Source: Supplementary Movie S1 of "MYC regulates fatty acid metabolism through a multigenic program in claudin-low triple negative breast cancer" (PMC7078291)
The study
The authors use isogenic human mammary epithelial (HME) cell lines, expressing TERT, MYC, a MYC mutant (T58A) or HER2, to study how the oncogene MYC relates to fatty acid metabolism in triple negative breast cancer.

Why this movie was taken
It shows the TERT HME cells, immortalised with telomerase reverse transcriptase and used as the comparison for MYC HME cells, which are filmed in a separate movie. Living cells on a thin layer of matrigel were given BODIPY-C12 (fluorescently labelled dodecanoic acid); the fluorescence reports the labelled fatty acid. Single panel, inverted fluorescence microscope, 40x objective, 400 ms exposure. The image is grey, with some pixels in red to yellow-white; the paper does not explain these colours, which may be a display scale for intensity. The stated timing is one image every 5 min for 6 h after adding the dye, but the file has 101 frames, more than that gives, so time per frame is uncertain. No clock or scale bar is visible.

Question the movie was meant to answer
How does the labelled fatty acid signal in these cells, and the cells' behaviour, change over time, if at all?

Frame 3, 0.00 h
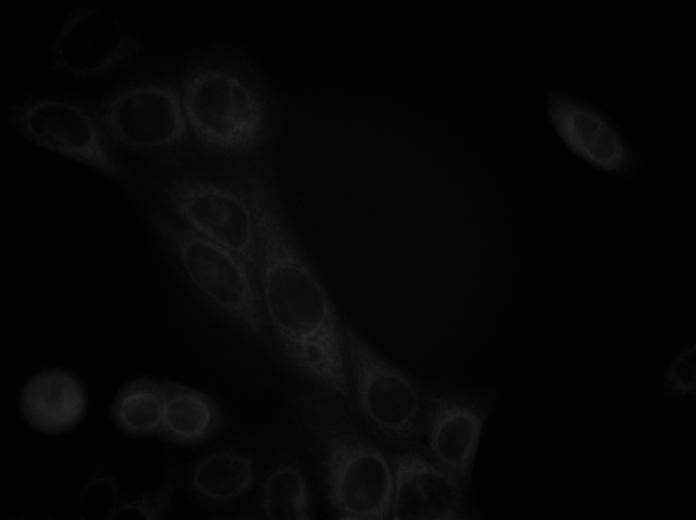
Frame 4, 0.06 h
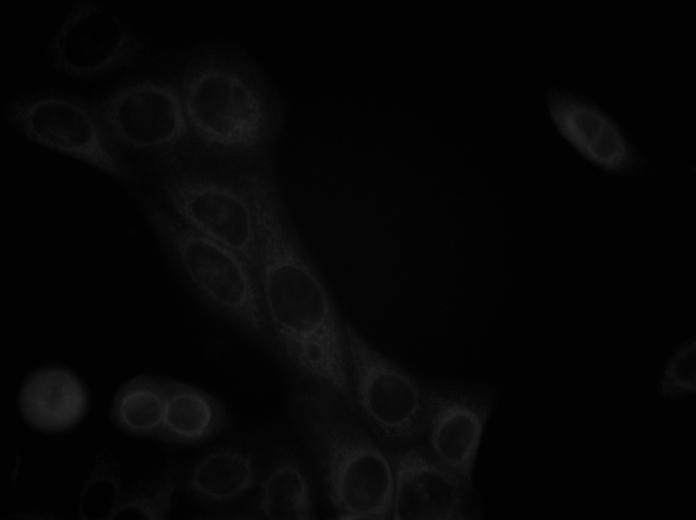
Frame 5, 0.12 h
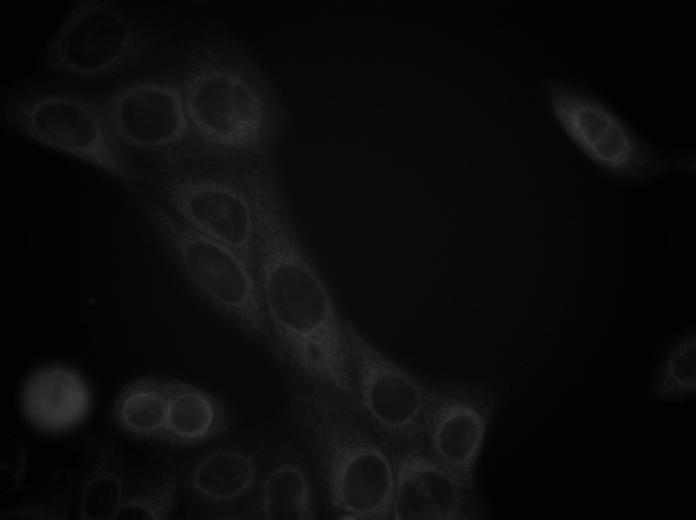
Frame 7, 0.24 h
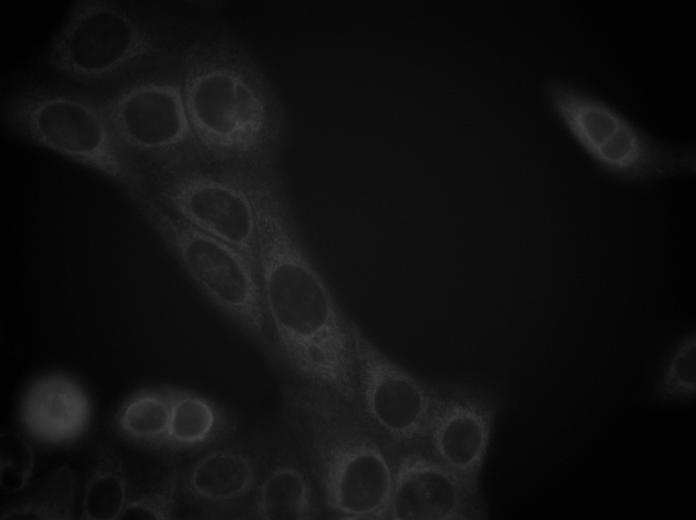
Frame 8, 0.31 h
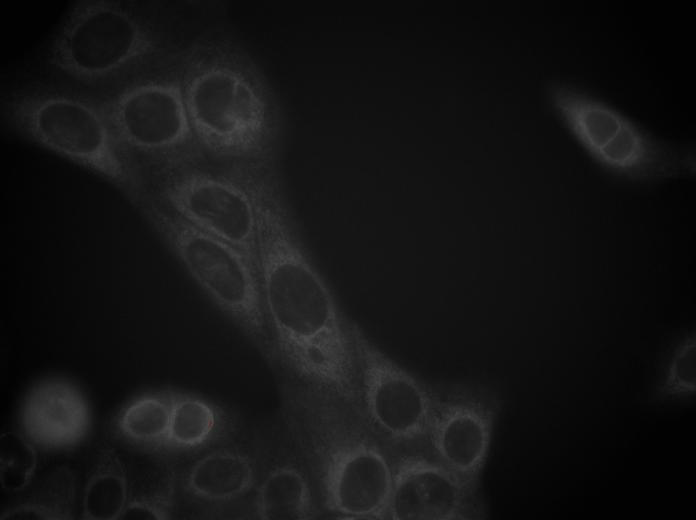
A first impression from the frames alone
Early loading does not predict late retention: the brightness ranking of the cells reverses. In the first 0.3 h the isolated cell, the paired nuclei and the rounded cell are among the brightest. By 4 to 6 h they are among the dimmest, while spread cells that began faint (lower-end, mid-strand and cleft-nucleus cells) carry broad perinuclear caps. Early signal in compact cells may mostly reflect membrane thickness in the light path. The later signal would then need a separate trapping or concentrating step that differs between cells. If so, a single early or late time point would rank cells oppositely, which matters for any MYC versus TERT comparison. Changes in cell thickness explain part of this for the dividing cell, but less well for the paired nuclei, which hardly change shape.

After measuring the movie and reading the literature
Brightness order mostly holds; compact cells spread out
After a fluorescent fat is added most cells keep their brightness order for hours, and the few compact cells that start brightest and end dim also spread out, which probably, but not provably here, explains much of their fall in rank.

First, what could not be tested: there is no z-stack, volume dye, raw intensity file or inhibitor, so neither thickness nor trapping is measured directly.

BODIPY-C12 lights the nuclear envelope and surrounding membranes, then builds into perinuclear caps and spots. The reader saw compact cells start bright and end dim and proposed that the ranking of cells reverses.

Part of this is real. Of 16 nuclei, three (two paired, one isolated) hold ranks 1-3 early and 9, 11 and 14 late. Their rings end at their early value while the other 13 rise 1.5-2.4 fold. One rounded cell is brightest early and its daughters are low later. But the order of the rest holds: early-late rho is +0.72 (p=0.006) in those 13, or +0.85 with ring medians. With all 16 it is +0.33 (not significant) or +0.68; with the dividing cell, about zero. Of six spread cells said to begin faint, only E1 climbs from low to high. In the MYC movie no reversal appears among 14 tracked cells: +0.91, +0.77, then +0.42, the last not significant.

The claim that the paired nuclei hardly change shape is wrong. Their projected areas grow 1.57 and 1.42 fold, the most of 16, and the cell body spreads. The isolated cell spreads 18% from frame 21 while its mean falls 21% and its sum only 5%. That is what flattening predicts, and a crude area correction brings the paired nuclei to about 3rd and 6th.

Several measurements go against a purely geometric account. For the dividing cell and the paired nuclei, summed signal is kept with a cell-free background but falls by over a third with a local one, so conservation is clear in one of three. E3's nucleus grows 1.32 fold yet it keeps rank 4. Area growth predicts late gain only when the three compact nuclei are included (-0.50, p=0.049; otherwise -0.14). And the isolated cell's sum stops rising while 12 of 13 other rings go on, so differing storage or loss of dye remains open. I put spreading as the main cause at about 65%.

Metabolic trapping (PMC3467455), cell-dependent BODIPY-C12 storage (PMC4849650) and projection bias (PMC11368818) are all known. The paper reports higher uptake in MYC cells and fluorescence 'particularly during cell division'; Figs 2, 3, 4 and 6 and the supplement passages show no uptake trace. The lesson is a caution about comparing mean brightness between cells of different shape.

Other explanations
1. Cell-specific trapping, storage or loss of dye, adding materially to the compact cells' fall: about 35%, not exclusive of spreading. For: point (d) above; at near-constant nuclear area late gain runs 0.97 (B1) to 1.45 (E1); a falling sum under local background would fit loss. Against: early signal does not significantly predict late gain (rho -0.36, p=0.17, n=16; +0.18, n=13); E1/E2 gain drops from about 1.45 to about 1.2 with medians, so lies in local caps. Untested: no inhibitor or droplet marker.
2. Haze and uneven illumination: real, about 15% that they drive ranks; rho is +0.60 raw and +0.68 subtracted. But they do decide the summed-signal test for 2 of 3.
3. Red display scale: about 5%; capping leaves rho unchanged.
4. Focus drift: about 5%; sharpness index rises in the paired nuclei and in the isolated cell ends near its start after a mid-movie rise.
5. Bleaching: about 5%; all cells get the same exposure and most rings rise.

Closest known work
PMC4849650 (opened by passages), nearest: live BODIPY-C12 in placenta. Same: all layers take it up, cells differ in esterification and droplets. Differs: different cell types and maturation, minutes not hours, no rank test.
PMC3467455 (opened by passages): uptake as transport plus trapping by intracellular acyl-CoA synthetases. Same: the reader's two-step idea. Differs: no cell-by-cell comparison.
PMC11368818 (opened by passages): projection and diffraction bias single-cell intensity in widefield images. Same: the geometric error. Differs: bacteria.
PMC7063569 (abstract only): cells become spherical at mitosis; no lipid dye.
Left as new: only the descriptive rank measurements in this culture. Searches returned no paper reporting an early-late rank reversal.

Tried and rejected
Flat-field fit extrapolates badly at left and lower edges; used only for the isolated cell. Ring/nucleus ratio: unstable at frame 4; later rises to about 1.7 and returns to about 1.4 in the paired nuclei, so no clear loss of contrast. First nuclear outlines failed at frame 4 (isolated cell 2449 px against 1342 at frame 8), giving a false late/early of 1.02; later outlines use frames 8-14. Claim that the dividing cell's mean halves: partly due to a rising local background; with cell-free background the fall is 36%. Claim that summed signal is kept in the dividing cell: depends on background, so withdrawn as proof. S2 tracks a, d, o, r, s, t, u and q drifted, ran off or divided and were left out.

